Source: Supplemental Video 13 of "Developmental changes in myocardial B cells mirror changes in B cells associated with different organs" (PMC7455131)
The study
The authors compare B cells from the heart, blood, spleen, liver and lung of healthy mice, from embryo to adult, using flow cytometry, tissue staining, live imaging and single-cell RNA sequencing.

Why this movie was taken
It is one of three live recordings of the lung of adult CD19-tdTomato reporter mice (CD19-Cre x Rosa-tdTomato, B cells labelled), made by two-photon intravital microscopy. One panel. The legend gives B cells green (many look yellow in the frames), blood vessels red and DAPI blue; the methods do not explain the blue signal. Vessels were filled by intravenous injection of fluorescent dextran (legend) or 655-nm Q-dots (methods). The methods describe stacks of 21 planes, 2.5 µm apart, with video-rate frames averaged to match the ventilator and reduce movement artifacts. The printed clock runs from 0 to 19.348 s over 50 frames, about 0.4 s apart; this is hard to reconcile with the stated 0.5 s per slice. Scale bar 30 µm.

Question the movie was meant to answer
Where are B cells relative to the blood vessels of the living lung, and how, if at all, do they move?

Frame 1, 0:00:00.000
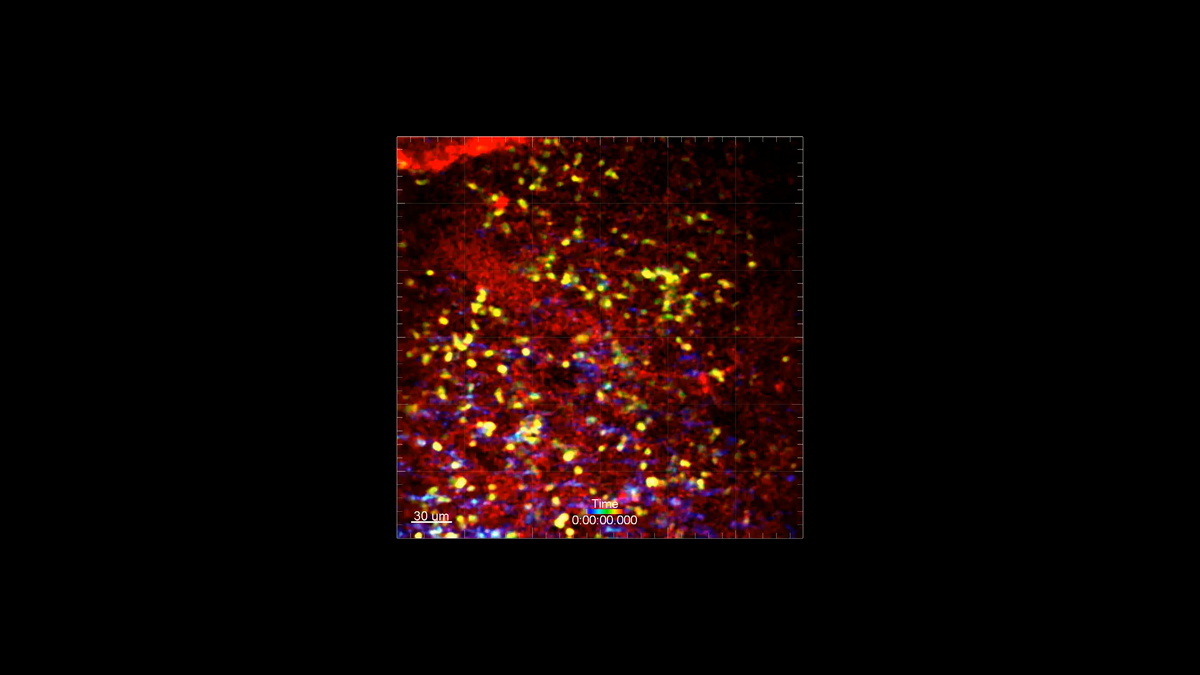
The living lung is a gas-exchange surface in which thin alveolar walls carry a dense mesh of capillaries, fed and drained by larger vessels. Many lung capillaries are no wider than a neutrophil, so in other studies neutrophils stop, elongate and move on, forming a "marginated" pool (PMC13419584); B cells, somewhat smaller, may be held up in a similar way. In this mouse, CD19-Cre switches on tdTomato in B cells, and an injected tracer fills the plasma. The recording asks whether B cells are carried by flow, crawl, or stay put, and whether they sit inside vessels or in tissue.

At the start, B cells are abundant and widely dispersed through the finely perfused parenchyma. Most are compact bodies roughly 5-8 µm across, as expected for lymphocytes; some are elongated, perhaps squeezed in capillaries, and several lie in small groups. One large, tracer-filled vessel crosses a corner, with no clear B cells in its lumen. Near it, a dimmer, smooth, tracer-rich band almost free of B cells is probably another broad vessel, out of focus. Fast-flowing cells could be lost from both in frame averaging. Darker patches are probably airspace or poorly sampled depth. Many B cells also show signal in the vessel channel, but tdTomato spillover or overlap in depth could produce this, so it does not prove they are intravascular. The DAPI-assigned signal is partly fibrous, so collagen may contribute. Motion cannot be judged yet.

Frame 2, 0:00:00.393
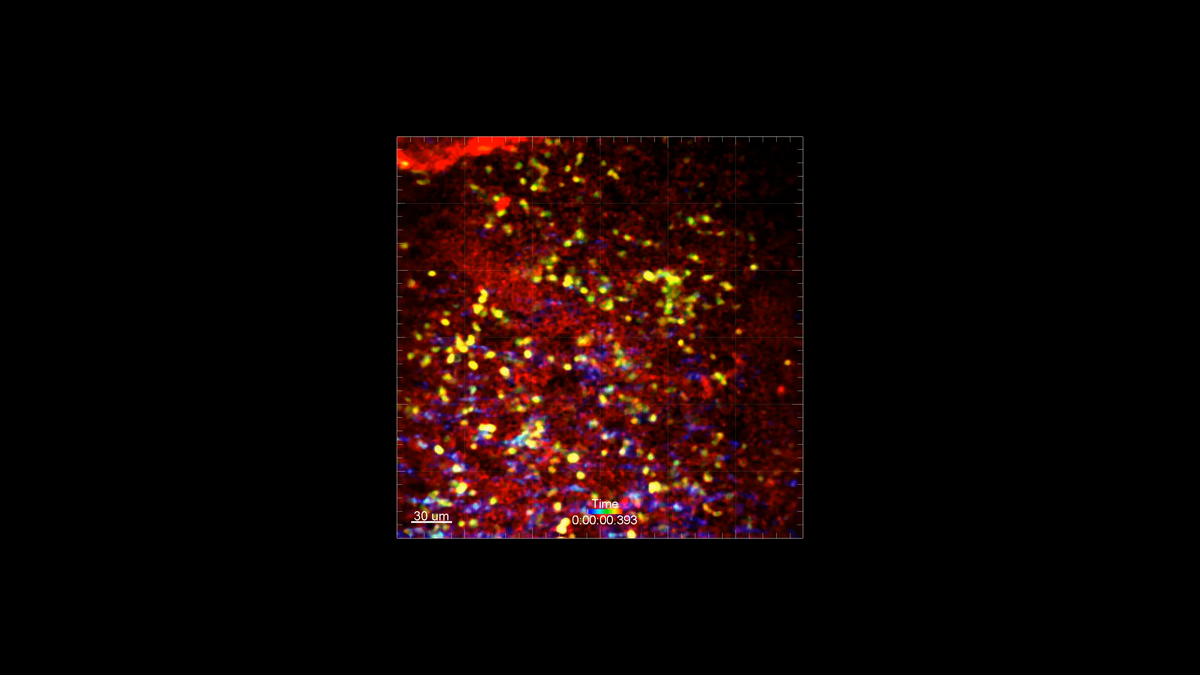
Most B cells are holding their places in the lung while the tissue carries them. Across the parenchyma they shift together by about 1.5-4 µm, more at the deeper-stained end of the field than near the large vessel, and keep their groupings. Small tracer-filled structures shift the same way, so ventilation or the heartbeat is probably moving and slightly stretching the tissue. Crawling cannot explain this: lymphocytes in other tissues migrate at roughly 5-15 µm/min, about 0.1 µm or less over this interval.

A minority behave differently. In the lower parenchyma, a few bright B cells are missing from where the shared shift should have put them, and others appear where none was evident. Some are probably being carried through capillaries by blood, but moving in or out of the imaged depth would look the same, and two frames cannot link them reliably. The stationary majority fits retention, either inside capillaries or in tissue.

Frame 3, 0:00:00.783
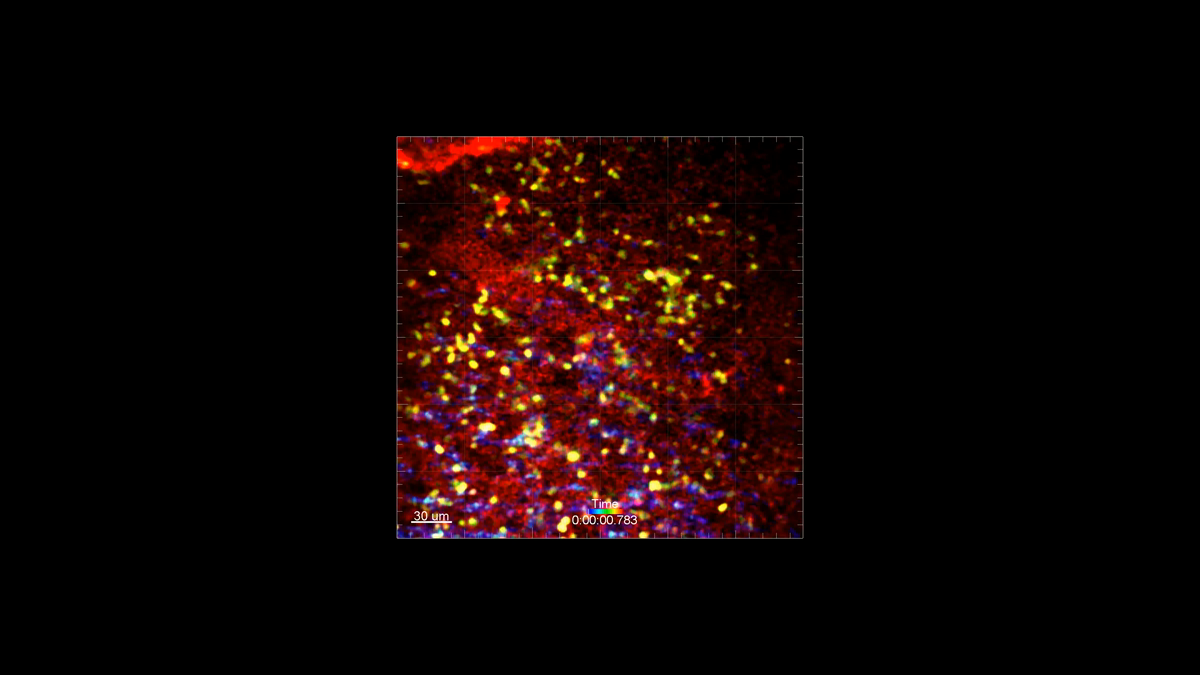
Most B cells stay where they were in the lung, and the tissue has nearly stopped moving. The bright B cells keep their spacing and shift by no more than about 1 µm, less than in the previous interval. This supports ventilation or the heartbeat as the cause of the earlier shared displacement, and retention for most cells.

Against this steadier background, turnover of a few B cells is easier to see. In the lower parenchyma, a compact bright cell appears beside a neighbour that has not moved, another appears near the field's lower edge, and two orange-toned spots that were absent in the first frame and present in the second have already gone, while the B cells next to them remain. A visit of under 0.8 s is too fast for crawling, so these changes probably reflect transport by blood, although individual cells cannot be linked and small changes in depth remain possible. Faint streaks in the same region, up to about 20 µm long, keep the place they had in the first frame, so they are better read as dim, standing B-cell or tissue signal than as cells passing along a capillary.

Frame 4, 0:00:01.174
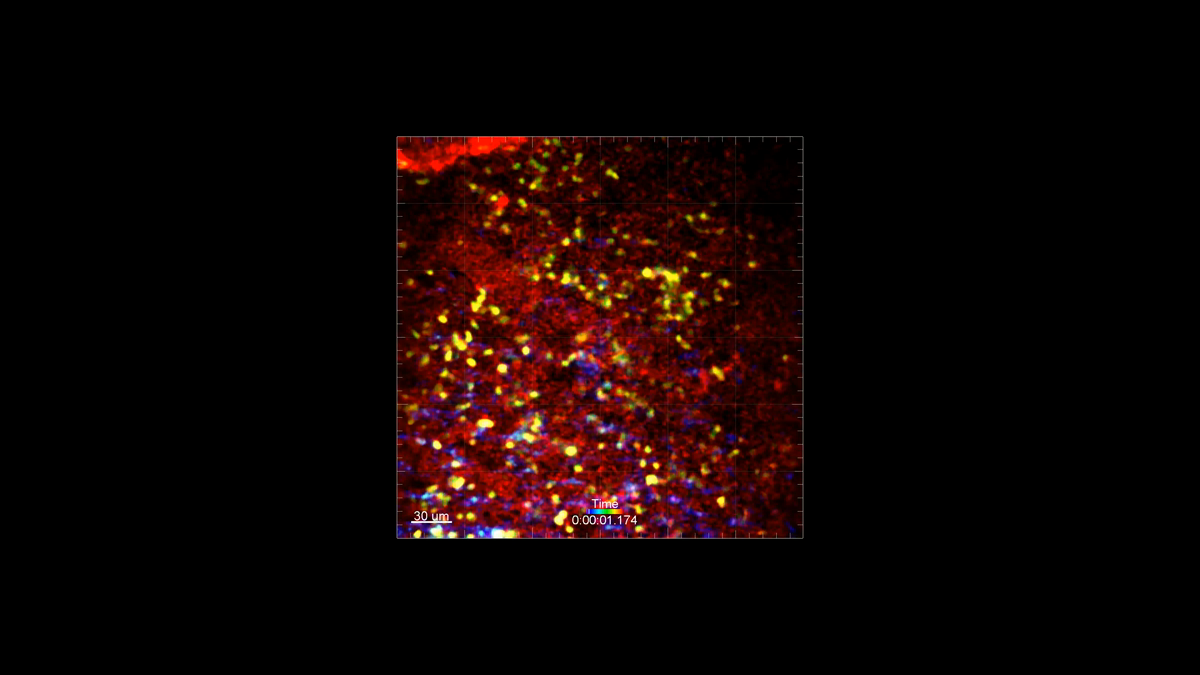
Breathing or the heartbeat is probably moving the lung again, and most B cells ride with it. Bright B cells keep their neighbours while shifting toward the large vessel, by about 1.5 µm close to it, about 2 µm mid-field and about 4 µm at the far edge, which brings the lung back to within about 1.5 µm of where it began. A swing out and back within 1.2 s is what a respiratory or cardiac cycle would produce. The gradient means the tissue between is slightly compressed, by roughly 2%, rather than sliding as a block. B cells keeping their places in deforming tissue further supports retention, but does not show whether they sit inside capillaries or outside them.

The bright B cells that now crowd the field's far edge were probably brought into view by this shift, so they are not evidence of flow. Some local changes remain: a clustered group of B cells has lost its brightest part while neighbouring bright cells persist, and a few isolated spots have come or gone. Brief passage in blood could explain these, but so could a change in depth as the tissue deforms.

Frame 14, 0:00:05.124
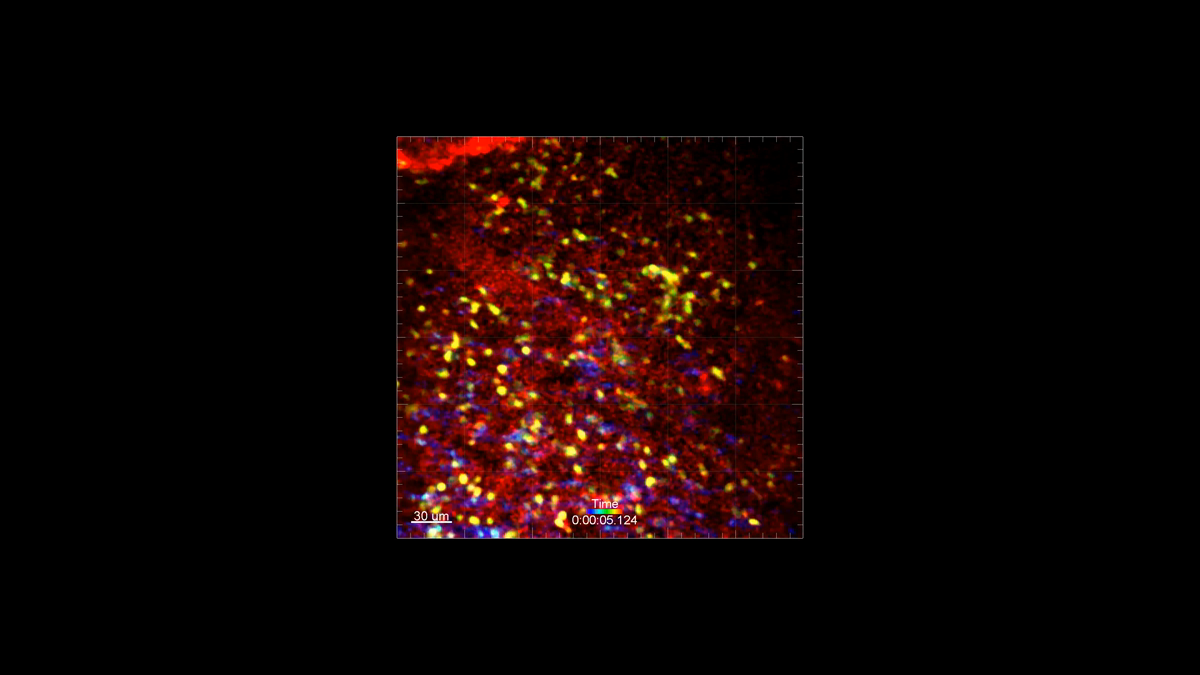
The lung now shows two B-cell behaviours side by side: long retention and turnover within seconds. The tissue has been swinging back and forth about every 1.3 s, as sampled here, and is again within about 1 µm of its position four seconds ago, so cells can be compared directly. Many B cells remain in place, including single round cells mid-field and the branching group in the upper parenchyma.

Among them, in the lower parenchyma, the brightest elongated body left at about 2.4 s and a large bright clump has gone, while separate B cells now occupy nearby sites. A compact cell beside a retained neighbour has stayed bright for about 3.5 s, drifting only about 2 µm, and another that appeared lower down has held for about 0.8 s. This stop-and-go exchange probably reflects B cells carried by blood and pausing in capillaries, as marginated neutrophils do. Unchanged neighbours make a depth shift less likely, though entry paths are not resolved.

Free passage may also be visible. Over the smooth, tracer-rich band near the large vessel, dim spots the size of B cells appeared at about 2.0 and 2.4 s, most of them for a single frame, as expected if B cells are swept through a broader vessel too fast to be followed.

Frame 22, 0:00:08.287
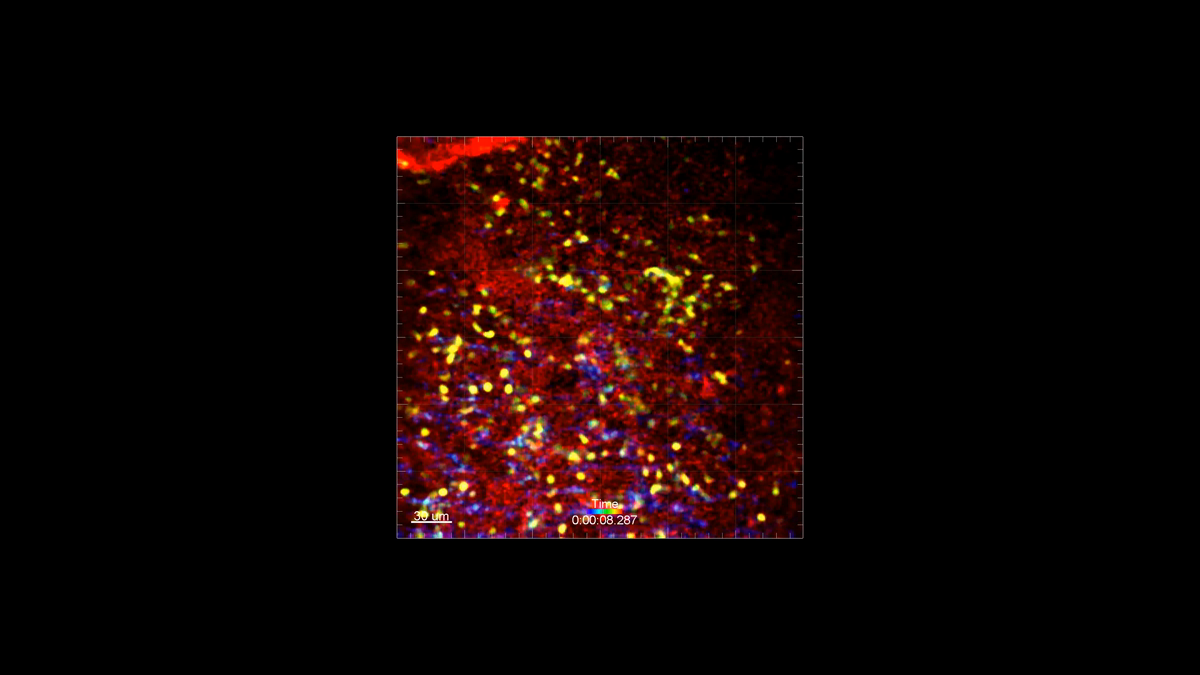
B cells keep exchanging positions within a stable alveolar bed. Over three seconds the branching group in the upper parenchyma and several single round B cells have stayed put apart from a shared shift of a few micrometres, so retention now spans at least 8 s for some.

In the lower parenchyma, two B cells have left and two round ones now sit in a short row beside a retained cell. The newcomers have held still for about 2.7 s and 1.5 s, which fits arrest better than passage; the second site was also occupied for one frame, then empty, just before. The compact cell at the row's end, in view in every frame, has crept about 5 µm relative to that retained neighbour and changed from sideways-stretched to upright. At about 1.6 µm/s this is some ten times faster than crawling, so it is probably squeezing along a capillary. Further down, bright cells come and go within 0.4 s beside a B cell that stays. Curved, elongated B cells nearby probably conform to capillaries, supporting an intravascular position for some, but the vessel walls are not resolved.

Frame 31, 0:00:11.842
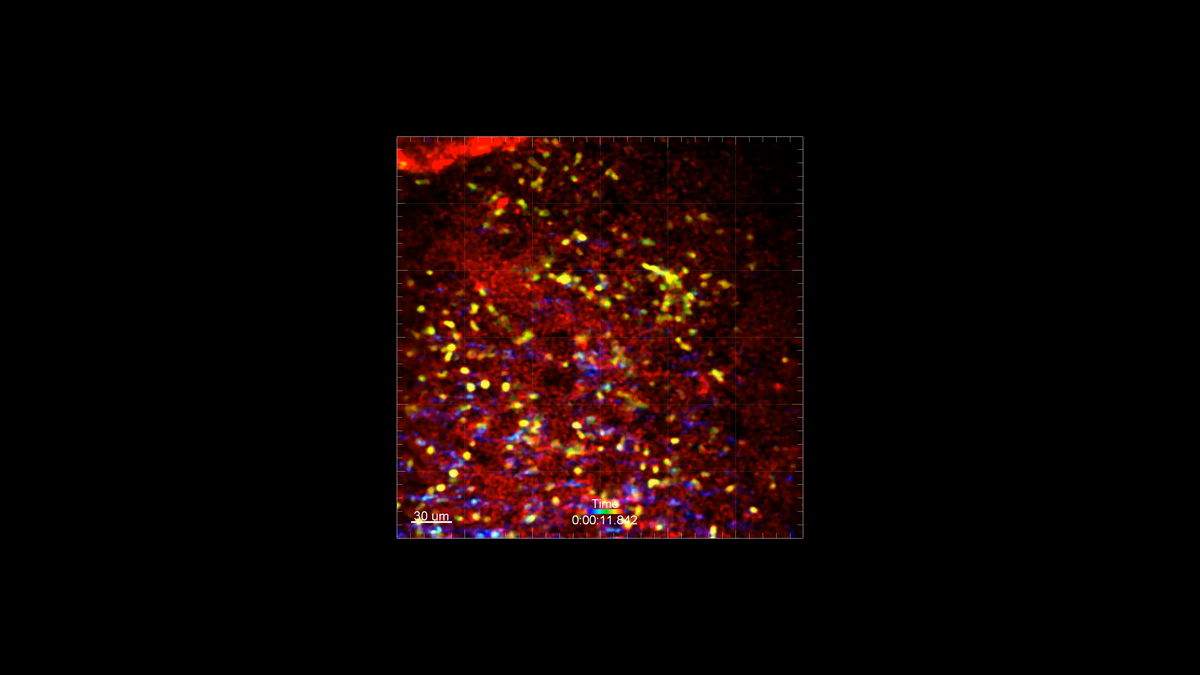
B cells continue to stop and go in the lung, and here one long-held cell can be followed as it breaks free and is caught again. The retained cell beside the short row in the lower parenchyma had not moved by more than about 2 µm for nearly 10 s. At 10.27 s it lies about 14 µm away, touching a cell of the row, and by 10.66 s it has lodged a further 14 µm on, where it stays for over a second. That is about 35 µm/s, hundreds of times faster than crawling, while the three cells of the row keep their places to within about 1 µm. Blood probably dislodged it and carried it along a capillary. Identity is inferred, but a cell leaves, one appears midway and one stops beyond, in consecutive frames.

Lower down, two touching B cells separated within 0.4 s: one site is about 4 µm away, the other about 15 µm. Their retained neighbour did not move, so tissue motion cannot explain it. If these are the same cells, one travelled at roughly 40 µm/s, and both then paused. The cell that had crept to the end of the row has halted.

In the upper branching group, a hooked strand has straightened over about 2 s to roughly 28 µm, too long for one lymphocyte, so several B cells probably line up in a capillary.

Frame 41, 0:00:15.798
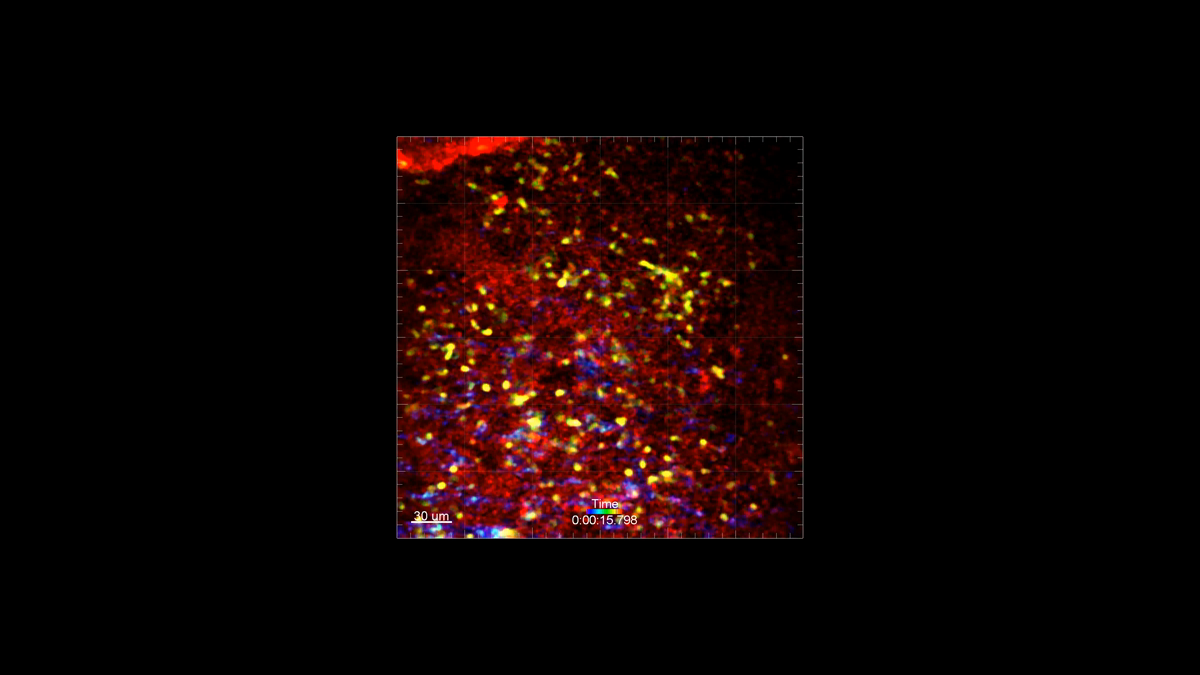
B cells are still arriving, lodging and leaving one by one, and even an arrested cell can be released abruptly. In the short row in the lower parenchyma, the end cell that arrived at about 5.5 s, some 10 s ago, vanished within 0.4 s. In the same step the middle cell, still until then, jumped about 3.5 µm and stopped again, while the third stayed. A release that shifts its neighbour fits blood pushing cells along connected capillaries; a depth change is less likely with the third cell unmoved.

Nearby, an elongated B-cell body lodged while that end cell was still present, so it is not the same cell relocated. Within 0.4 s it stayed near the same site but changed its tilt, perhaps being reshaped by flow or a narrow lumen, although it could be two touching cells. Other newcomers have held still for at least 0.4 to 1.2 s. One of the sites emptied at about 6 s was refilled at 12.2 s, within about 1 µm of the same place, and has stayed occupied, as if a fixed feature of the vessel catches cells there.

The upper branching group and its straightened strand persist through this interval, while most exchange is seen lower down. Vessel walls remain unresolved.

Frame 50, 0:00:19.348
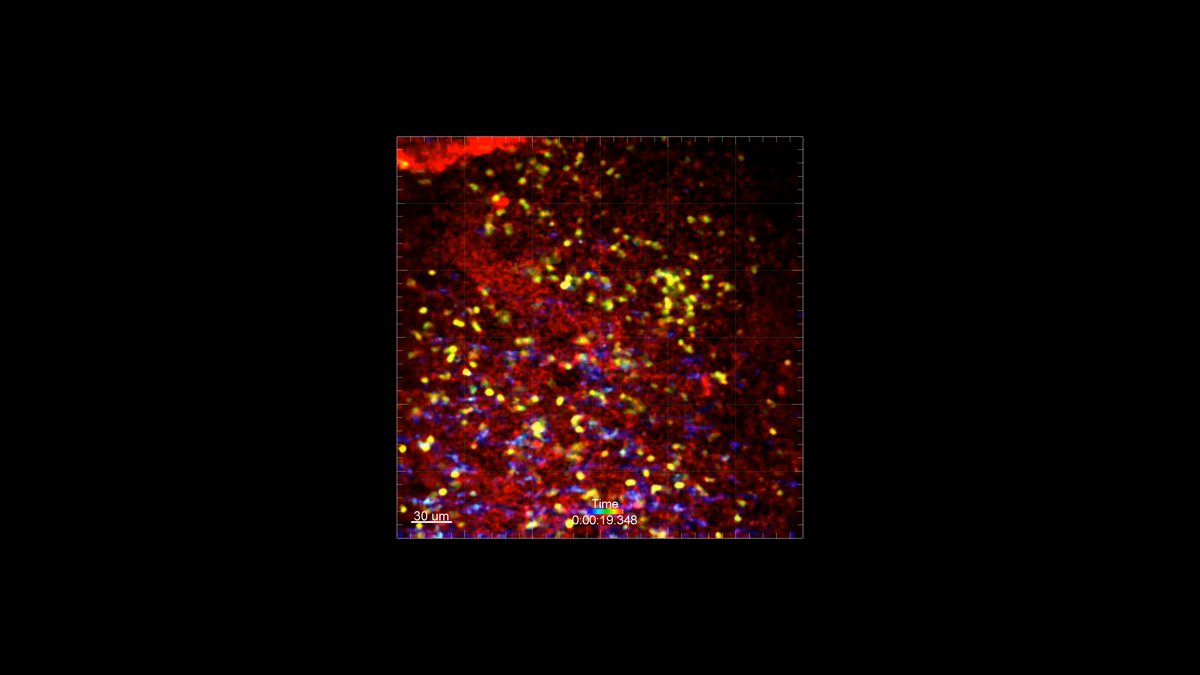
B cells go on changing places over these last 3.5 s, and one arrested cell now slides in steps rather than leaving outright. In the short row of the lower parenchyma, the cell that had been halted at one end for about 9 s moves about 8 µm in some 1.2 s, coming about 5 µm closer to its retained partner, then pauses. This is far beyond crawling and not shared by its neighbours, so blood is probably pushing it along a capillary. It ends within about 2 µm of the place it held in the first seconds, so it has travelled the same short path in both directions; perhaps pressure or flow in that segment reverses. The elongated body beside it has gone.

Nearby, a bright body comes within reach of a retained B cell over about 0.8 s, joins it at 18.5 s as a flat pair, and between the last two frames the pair reshapes into a hook about 13 µm long while the adjacent clump holds. This is probably two B cells following a curved capillary.

Exchange also reaches the upper branching group: the outer part of its strand separates at about 16.6 s and is gone by 17.0 s, leaving the inner part in place. Losing only part supports several cells in line. Many other B cells remain, shifted about 1-6 µm with the tissue. The movie thus favours stop-and-go passage plus retention; whether any B cells sit outside vessels remains unresolved.

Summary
The lung's capillary bed carries B cells in blood but also detains them. From 0 s, B cells are dispersed through the perfused parenchyma, and most move only with the tissue, which swings by up to about 5 µm roughly every 1.3 s as sampled, probably from ventilation or the heartbeat (a faster rhythm could look like this at 2.5 frames/s). Once this motion is removed, about 70% of the bright sites seen at 0 s keep B-cell signal to the end; chance overlap would give about 20%. Among them, individual B cells arrive, stop and leave, each change often taking under 0.4 s.

The kymograph follows this along one line in the lower parenchyma. One B-cell site empties at about 2.4 s and another at about 6.6 s. A third fills briefly, then again at about 6.7 s, and stays occupied to 19.3 s, while other visits last only about 1 s. The cell at that third site jumps about 3.5 µm at 15.4-15.8 s, just as its neighbour is released, then holds. The upper strand straightens by about 10.7 s and loses its outer part at about 17 s.

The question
Partly answered. Movement is the clearer half: many B cells stay put, while others stop and go too fast for crawling. The best example sits still for nearly 10 s, moves about 27 µm between 9.9 and 10.7 s, and is held again to the end. Blood is the likeliest carrier, so the exchanging cells are probably inside capillaries. Dim, B-cell-sized spots that mostly last one frame over a broad tracer-rich band suggest that some B cells also pass freely through a larger vessel.

Position is less clear. Capillary walls are not resolved. The vessel-channel signal at B cells does not help: where a site was clearly empty it rises two- to five-fold when a B cell lodges and falls when one leaves, although a cell should displace plasma tracer, so it probably includes spillover from the cell. In the companion 10-minute lung recordings, where the vessel network is clearer, at most about 2% of B cells lie in tracer-poor areas, against 13-18% of random points, which fits a position in or along vessels. Retained cells could still be inside or just outside them. Nineteen seconds is too short to exclude slow crawling.

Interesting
1. The same places catch B cells repeatedly. One site empties at about 6 s and is refilled at 12.2 s within about 1 µm, and one cell creeps away from its first position, waits about 9 s, and returns to it. Narrow segments or branch points may act as traps, with flow or pressure that can reverse. Moderate confidence in the reuse, low in the cause. Faster imaging with sparse B cells and resolved capillary walls would test it.

2. Turnover is uneven: about 7% of B-cell sites near the large vessel lose their cell, but about 31% in the lower parenchyma, where those that leave are slightly brighter and rounder. They could be distinct populations, or differ only in depth or flow. Moderate confidence in the pattern, low in its cause. Intravenous anti-CD45 or anti-B220 labelling, then sorting, would separate intravascular from tissue cells.

3. Dwell times vary from under 0.4 s to the whole movie, and release is sudden. Both narrow lumens and adhesion could contribute; in mouse lung, blocking LFA-1 and VLA-4 reduces intravascular NK cells (PMC12559431), but whether B cells use them here is unknown. Blocking LFA-1 or α4 integrins while measuring dwell times and capillary flow would distinguish them.

